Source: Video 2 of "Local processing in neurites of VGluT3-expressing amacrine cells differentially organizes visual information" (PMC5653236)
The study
The authors use two-photon calcium imaging in isolated, flat-mounted mouse retinas (ventral part) to ask how VG3-AC neurites process visual stimuli. The arbors of about seven neighbouring cells overlap at any point.

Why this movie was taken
To examine responses to stimulus position. VG3-Cre:Ai148 mice express the calcium indicator GCaMP6f (brighter when calcium rises) mostly in VG3-ACs. Top: stimulus display, with a white vertical bar (50 µm wide; 1.5 s on, 1.5 s off) at different horizontal positions; red box, scan region (13 × 100 µm); scale bar 100 µm. Middle: GCaMP6f images at 53% depth of the inner plexiform layer; scale bar 20 µm. Bottom: normalized response traces of pixels from four parts of the scan field, coloured like the line beneath it (purple, blue, green, yellow-green); time bar 2 s. Bars were shown in random order, but the movie is reordered by position. Imaging was at 9.5 Hz; playback is sped up 2.5-fold. No clock is printed.

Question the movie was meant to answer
Does neurite calcium change with the bar's position, and how do the four parts of the field compare?

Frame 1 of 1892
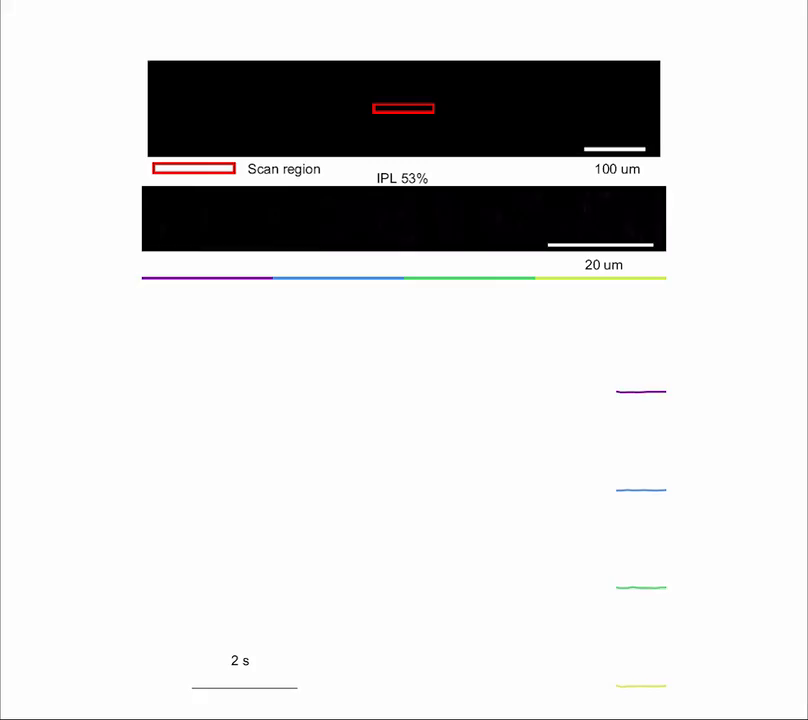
The system is the plexus of VG3-AC neurites in the middle of the mouse inner plexiform layer, at 53% depth, close to where the ON and OFF sublayers meet. From other work, VG3-ACs are axonless interneurons that receive excitation from both ON and OFF bipolar cells, are shaped by inhibition from other amacrine cells, and release glutamate and glycine from the same neurites that collect input. Depolarization probably opens voltage-gated calcium channels there, so GCaMP6f reports activity close to the signal that drives release.

The experiment asks how far an input spreads. If voltage spread evenly through each arbor, all four stretches of the strip should share much the same preferred bar position. If neurites process input locally, each stretch should respond best to bars over its own patch of retina, and the preferred position should shift along the strip. Since about seven arbors overlap here, each stretch pools neurites of several cells.

For now the plexus is at rest: no bar is on the display, the neurites are almost invisible, and all four traces are short and flat. Calcium is therefore at a steady baseline, although the near-black image may partly reflect display scaling, so it does not show that calcium is absent.

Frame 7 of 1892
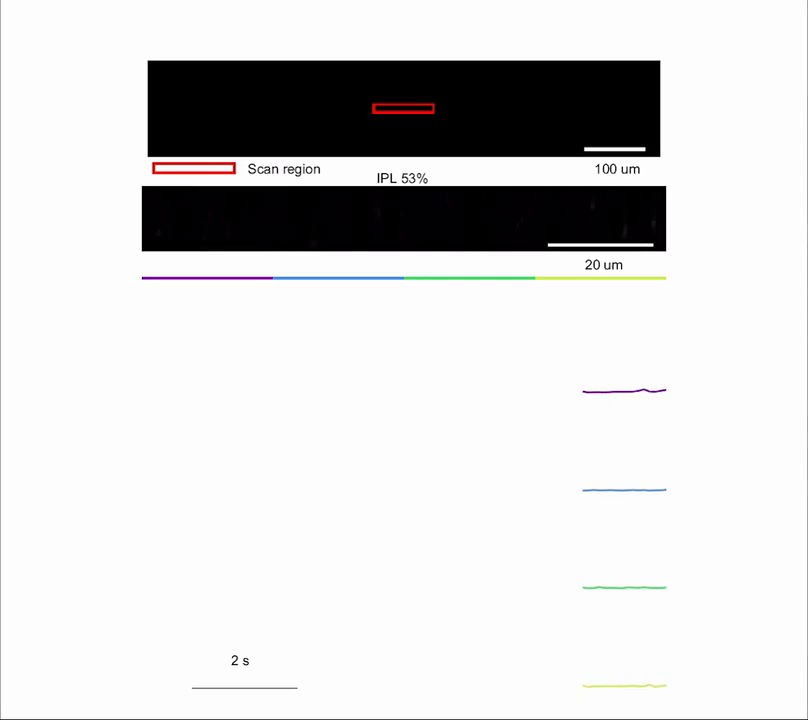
The VG3-AC plexus stays at rest over this roughly 0.6 s (by the time bar), as expected with no bar on the display to change bipolar cell release. The four traces stay essentially flat. The purple stretch has only a tiny bump, and the few faint specks, clearest in the yellow-green stretch, do not persist in the same places from one moment to the next.

A calcium rise driven by a shared light input should lift many neurites together and, given GCaMP6f's decay, outlast a single sample at 9.5 Hz. These specks do neither. They could be photon noise on dimly fluorescent labelled neurites, or small spontaneous calcium events in single varicosities, and one look cannot separate the two. Either way, the slight difference between stretches says nothing yet about local processing. This quiet period is the baseline against which responses to the bars can be judged.

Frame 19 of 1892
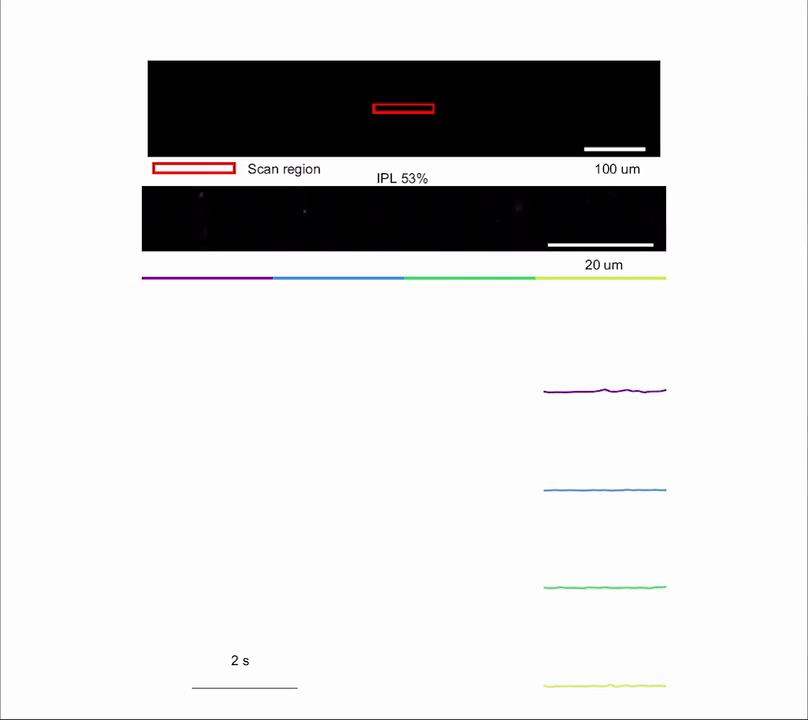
The VG3-AC plexus is still at rest. Over about 0.8 s more (by the time bar), no bar appears on the display and no stretch of neurites shows a sustained calcium rise. The few dim points now lie in the purple, blue and green stretches, away from the earlier yellow-green ones. The purple one holds its place over consecutive views, which suggests a real varicosity with a small calcium rise more than random noise; the others could be either.

The purple trace ripples slightly more than the others, but its wiggles stay small and return to baseline. Because the traces are normalized, this could mean only that noise is large relative to that stretch's peak response, so it is not evidence that its neurites are more active.

With over 2 s of near-flat baseline in all four stretches, any spontaneous bipolar drive to these neurites is probably too weak, too local or too steady to lift a whole stretch.

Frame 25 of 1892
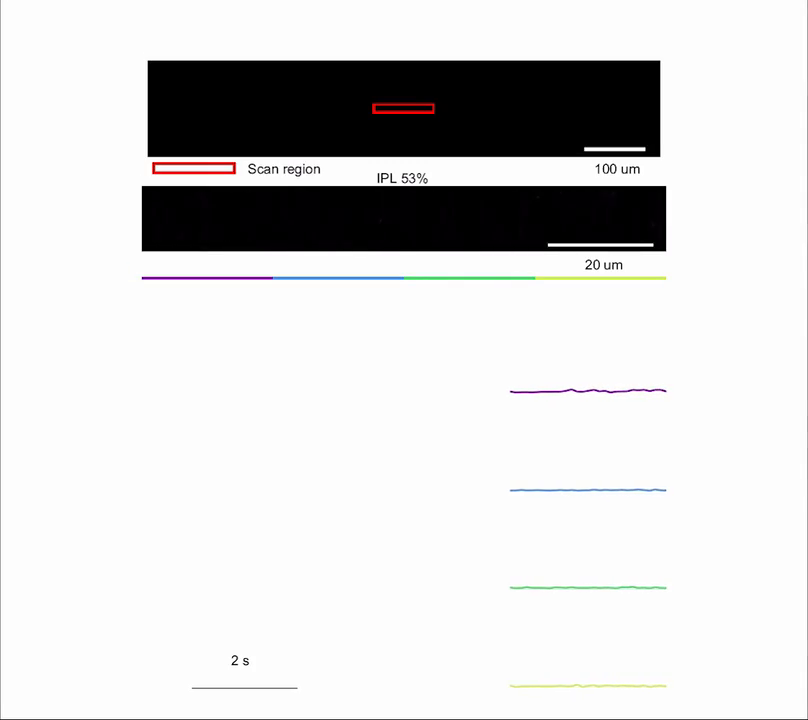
The VG3-AC plexus as a whole stays at baseline for another 0.65 s or so (by the time bar), with still no bar on the display and no sustained rise in any of the four stretches. The blue and green points are the first to go. The purple one lasts a little longer, about 0.4 s in all, and is then gone too. That is close to the lifetime of a brief GCaMP6f transient, so one varicosity probably took up calcium spontaneously without carrying its neighbours with it. A very faint point remains in blue near the green border. The purple trace's small ripple never builds into a transient.

The quiet baseline now lasts about 3 s, as long as one full bar on-off cycle. A response to a bar should therefore stand out from these fluctuations if it resembles a typical GCaMP6f transient, but nothing here yet tests whether the stretches prefer different positions.

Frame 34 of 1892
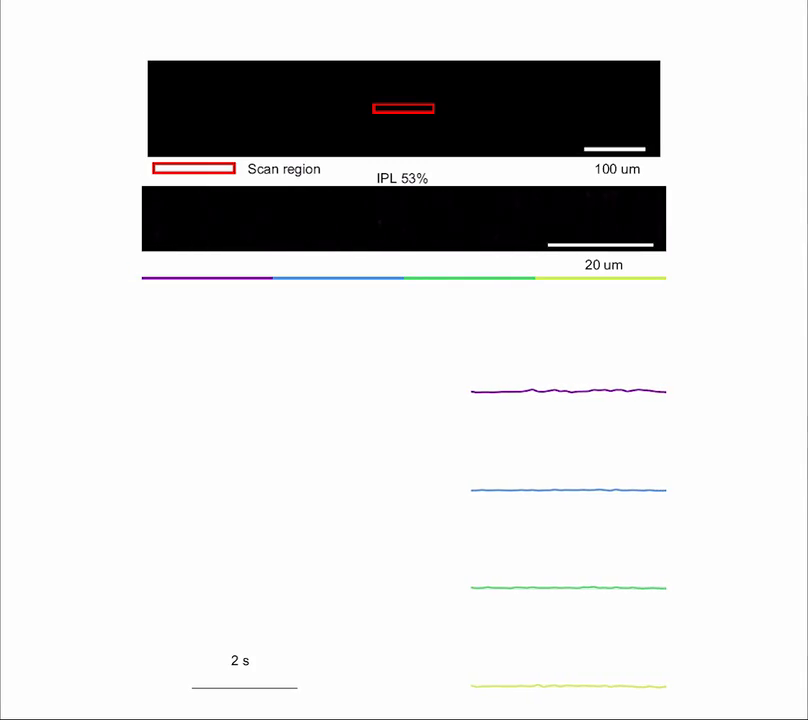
The VG3-AC plexus stays at rest for about another 0.7 s (by the time bar): no bar is on the display, and calcium shows no sustained rise in any of the four stretches. The purple trace makes one more low swell and settles again, within its earlier ripple.

The very faint point in the blue stretch, near its border with the green, drops out and then returns at about the same place, which pure detector noise explains less well. It could be a varicosity whose resting GCaMP6f signal sits near the display threshold, or a small local calcium fluctuation. The blue trace does not rise with it, so it is no sign of activity across that stretch.

The baseline now spans about 3.7 s, and position preference remains untested.

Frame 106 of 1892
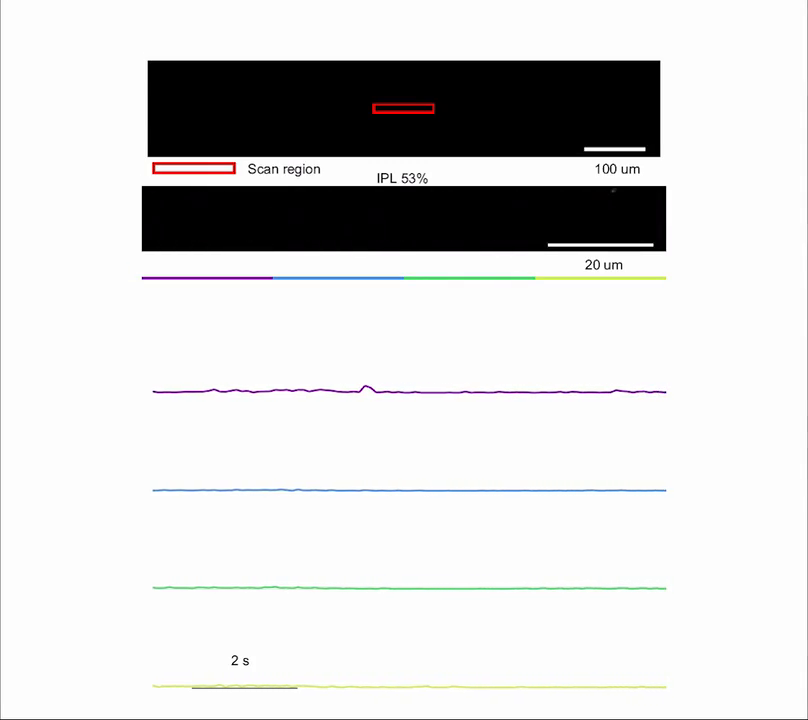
The VG3-AC plexus remains mostly at rest for about 6 s more (by the time bar), with no bar on the display. Just after the last note, the purple stretch produced its largest rise so far, a small bump lasting about 0.3 s that the other three stretches did not share. It came with a very bright varicosity at the place in purple that had lit briefly about 1.5 s before, and a dimmer one farther along. The same spot lit weakly again soon afterwards and once more near 8.5 s. Its return at one place favours brief spontaneous calcium entry in a single varicosity, perhaps driven by local bipolar release, over noise, although the decay is quick for GCaMP6f. Near 8.7 s, two more points in purple coincide with a smaller swell in its trace. A point in the yellow-green stretch does not lift that trace.

After the bump, the purple trace ripples less. The faint background falls at about this time in all four stretches, so a change of recording conditions or a join between reordered trials explains this better than declining activity in purple alone. Without a visible bar, these local events say nothing about position preference.

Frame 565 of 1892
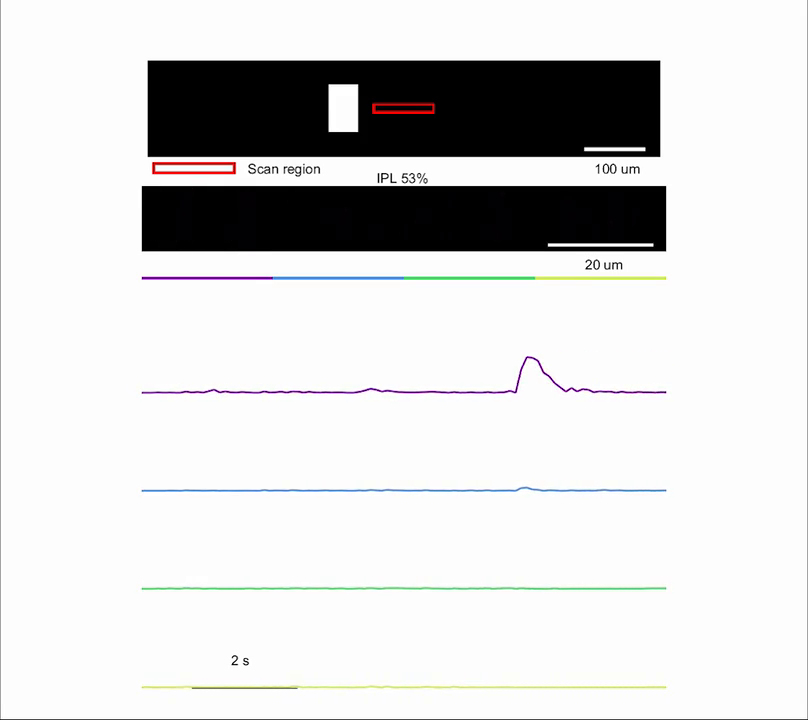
A bar close to the scan strip now drives the VG3-AC neurites, but mainly those nearest it. While bars were drawn from far away up to about 75 µm beyond the purple end, no stretch responded clearly. At about 50 µm, purple gave one small ON bump at the first presentation and almost nothing at the next two. With the bar's edge now about 25 µm away, varicosities and neurite segments brighten in the purple stretch at onset, to a peak nearly five times that bump. Blue rises slightly, with active points near the purple border, while green and yellow-green stay flat. This steep fall-off suggests that input weakens along the arbors instead of filling them, though bars over the other stretches must show that those neurites can respond.

Purple calcium peaks within about 0.4 s of onset and is nearly back to baseline after about 1 s, with the bar still on. ON bipolar excitation probably drives the rise, cut short by waning release and amacrine inhibition. No clear response follows bar offset. The bar has just reappeared, without a response yet.

The bumps during the first 9 s came with no bar drawn, so they remain best explained as spontaneous.

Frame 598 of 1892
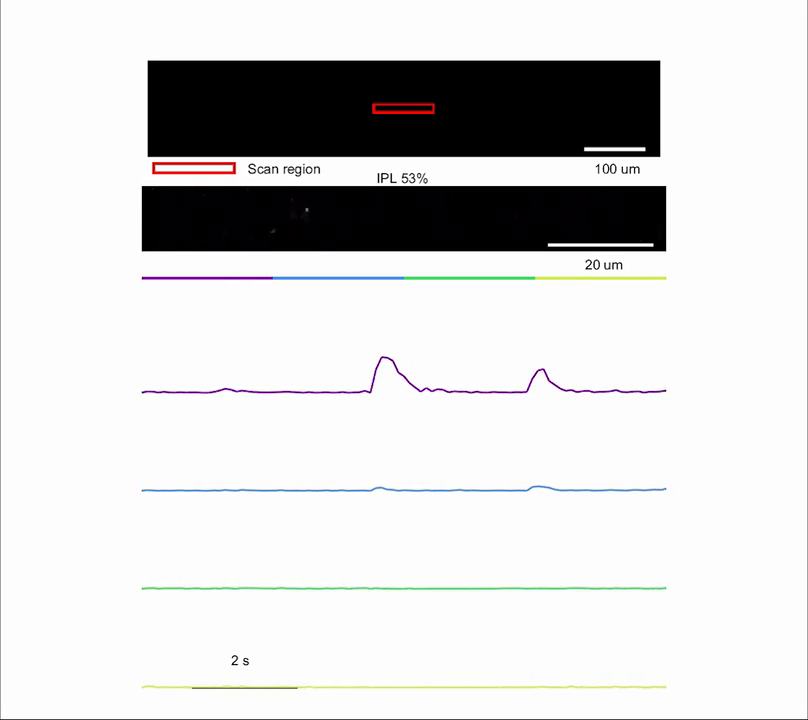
The VG3-AC neurites repeat their local ON response to the returned bar, which supports the fall-off with distance noted earlier. Varicosities brighten across the purple stretch and into neighbouring blue, while green and yellow-green stay at baseline. Purple calcium again peaks about 0.3 s after it begins to rise and returns to near baseline within about 0.7 s, before the bar disappears.

Purple's peak is about two-thirds of the previous one, while blue's small rise is slightly larger and longer. A change shared by whole arbors should move both the same way, so these stretches may be gaining or losing drive partly independently. Because trials were reordered, the smaller purple peak need not reflect adaptation.

After the bar disappears, a few isolated points light up near the purple-blue border. They could be weak OFF-driven or spontaneous calcium entry in single varicosities. Neither trace rises clearly above its ripple, so any OFF response is far weaker than the ON response here.

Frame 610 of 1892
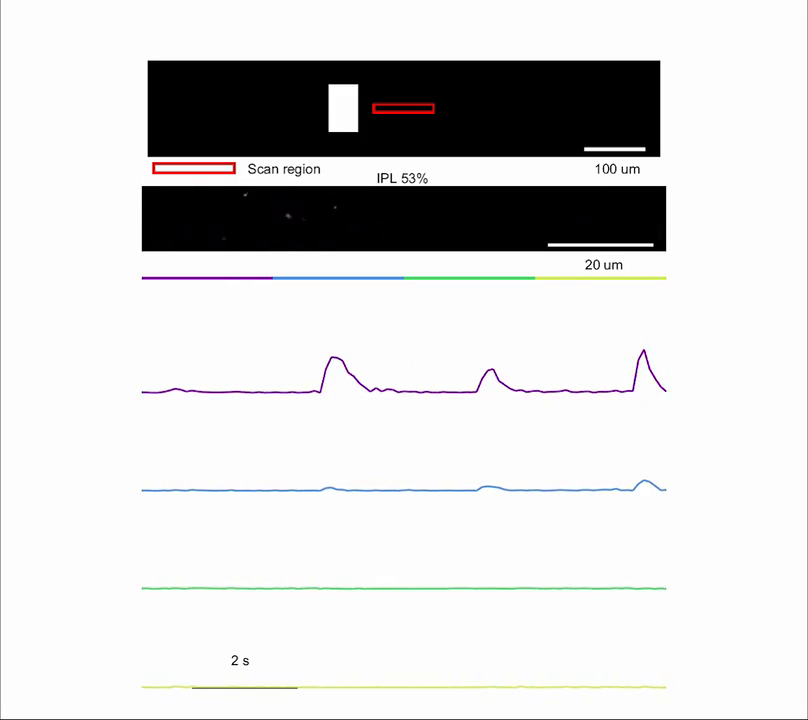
The VG3-AC neurites respond to the same nearby bar a third time, now with the strongest ON response of the three, yet it remains confined to the near half of the strip. At bar onset, varicosities light up through purple and well into blue, the farthest about 70 µm from the bar's edge, while green and yellow-green stay at baseline. A stronger response therefore recruits more of the neighbouring blue neurites without visibly invading the far half, as expected if depolarization or bipolar drive fades with distance.

Purple peaks within about 0.2 s and is nearly at baseline 0.4 s later, with the bar still on. A few of the brighter varicosities are still dimming, so the drive to them has probably largely ended.

Purple and blue now rise together, which weakens my earlier suggestion of partly independent drive; the previous opposite change in blue was small. Variable bipolar release or inhibition could explain the different peaks.

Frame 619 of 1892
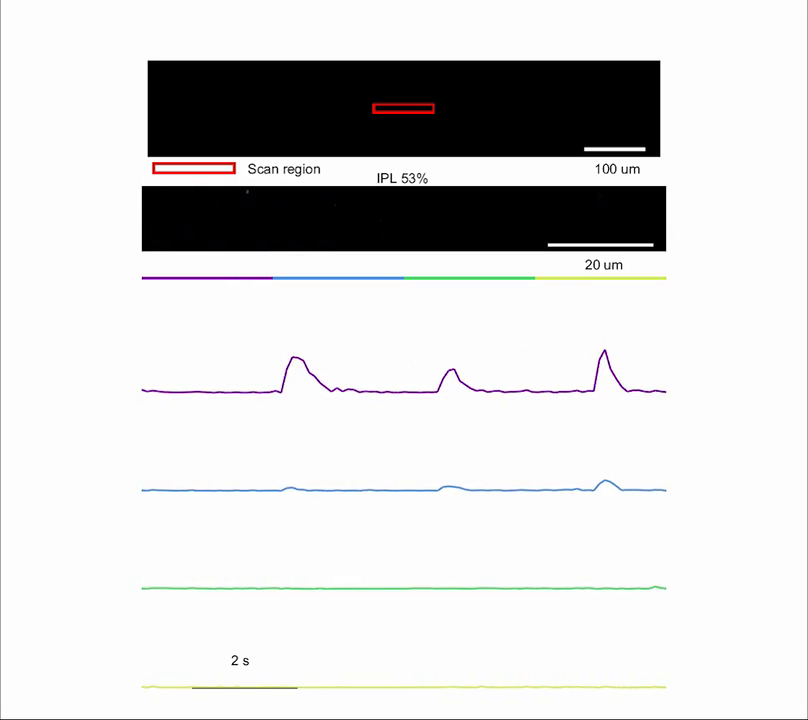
The VG3-AC neurites finish their ON response well before the bar goes off, supporting a transient drive. Purple calcium reaches baseline about 0.4 s after its peak, blue follows almost together, and the brighter varicosities are dark while the bar is still lit. GCaMP6f therefore clears within this time, so the underlying depolarization was probably briefer still, cut short by waning bipolar release, amacrine inhibition, or both.

The bar then disappears, and no stretch shows a clear OFF response yet. A faint point returns in purple, and a fainter one in blue, close to varicosities that had responded at onset. These could be the start of weak OFF-driven calcium entry, or resting fluorescence flickering near the display threshold. Green makes a tiny bump around the time of offset, but it is far smaller than blue's ON peak and no bright green varicosity accompanies it, so it is not clear evidence that input has reached the far half. The record stops too soon after offset to exclude a later OFF response.

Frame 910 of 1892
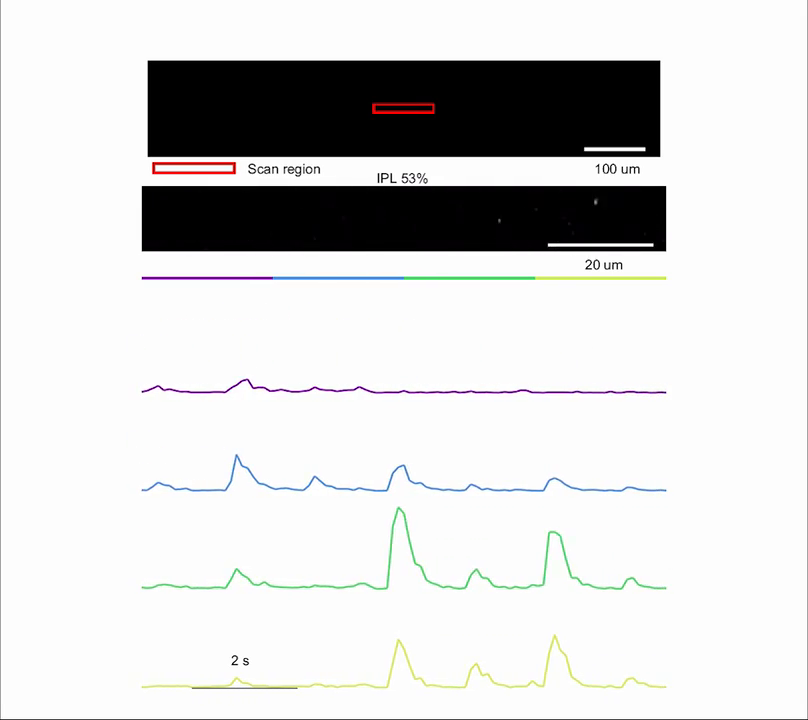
The VG3-AC neurites hand the response along the strip as the bar advances, so their preferred position does shift along it. With the bar just touching the purple end, purple gave its three largest ON responses, blue grew with each repeat, and green and yellow-green stayed nearly silent. With the bar drawn over purple itself, blue and green took over, strongest at the first presentation, while purple fell. With the bar over purple and blue, varicosities and neurite segments in green and yellow-green light up at onset, blue rises less, and purple stays nearly flat. This meets the earlier test: far neurites can respond, so their silence before reflected position. Input therefore seems to remain local within the overlapping arbors.

The strongest neurites lie beyond the drawn bar by roughly its own width, perhaps because the display and scan are misaligned; my earlier distances from the bar's edge are therefore unreliable.

ON calcium again fades before the bar goes off. Bar offset was followed by hardly any rise in purple, but it evokes a second, smaller one in blue once blue and green lead, and now in green and yellow-green, about a fifth to a half of the ON peak at its clearest. OFF bipolar excitation probably drives it, so ON and OFF inputs appear to converge in roughly the same place. It too has nearly ended.

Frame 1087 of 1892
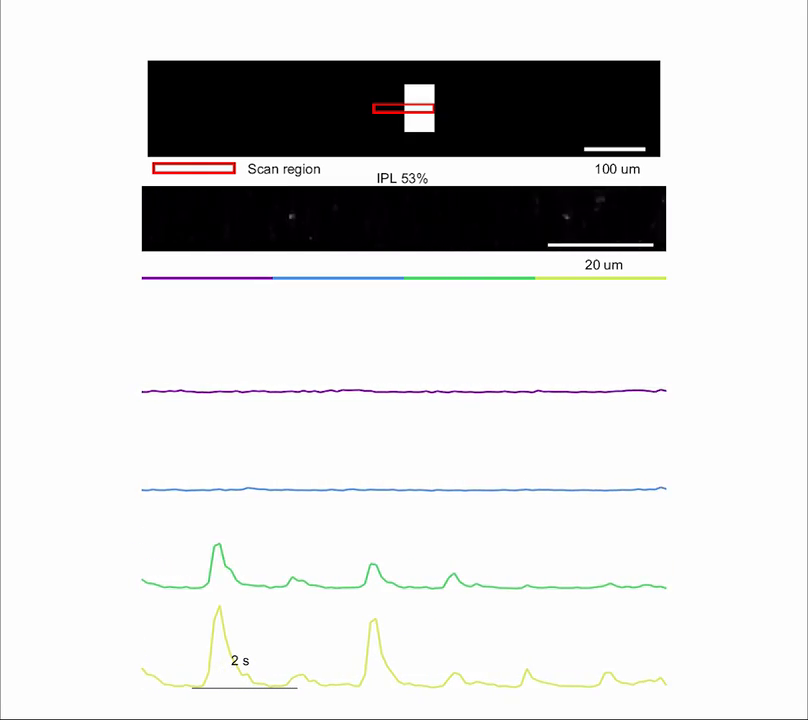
The preferred position moves further along the VG3-AC plexus and then runs off its end. Three cycles, with the bar at an intermediate position over blue and green, gave large ON responses in yellow-green and smaller ones in green, while purple and blue stayed flat. With the bar now drawn over green and yellow-green, its first presentation evoked only a brief ON response in yellow-green varicosities, about a quarter of the previous peak, and almost nothing in green. Neurites under the drawn bar should respond strongly, so this supports the suspected misalignment: the real bar is probably at or past the strip's far end.

The ON response fell, but yellow-green's OFF response after offset stayed about as large as before. Wider OFF drive is an unlikely reason, because recordings from VG3-AC somata found OFF centres narrower than ON centres and ON inhibition broader than OFF inhibition [PMC4467229]. Surround inhibition cutting ON excitation more is the better guess, though one trial cannot decide. The bar has just returned; the tiny lift at the end of all four traces is too small to call a response.

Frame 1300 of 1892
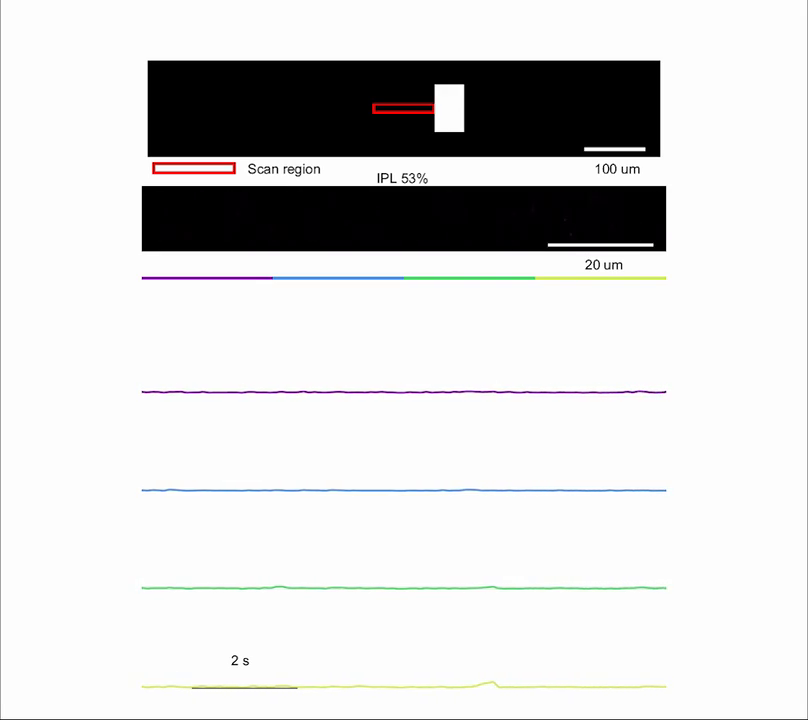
The VG3-AC neurites first recover their response and then fall almost silent as the bar leaves the area that drives them. Two more presentations over green and yellow-green lit yellow-green neurites and varicosities strongly, to about 40% and then 60% of their best peak, with small rises in green. The earlier weak response was therefore the low end of a wide trial-to-trial range. OFF rises followed both, at about a quarter of the ON peak, so the near-equal ON and OFF of that first trial did not repeat.

When the bar moved on by about 25 µm, every stretch went quiet. It was still drawn partly over yellow-green for three cycles, and has since been drawn just beyond that end, yet none of these onsets or offsets gave a clear response. The random trial order makes bleaching or gradual rundown an unlikely cause. A bar drawn beyond purple drove purple strongly, whereas one partly covering yellow-green fails at the opposite end. That asymmetry fits the suspected misalignment, although uneven inhibition could contribute. From these near-floor traces, loss of excitation cannot be separated from surround inhibition.

Yellow-green makes one tiny bump that climbs slowly and drops abruptly just as the bar position changes, unlike a GCaMP6f transient, so it is probably a join between reordered trials. The bar has just returned, too recently to judge.

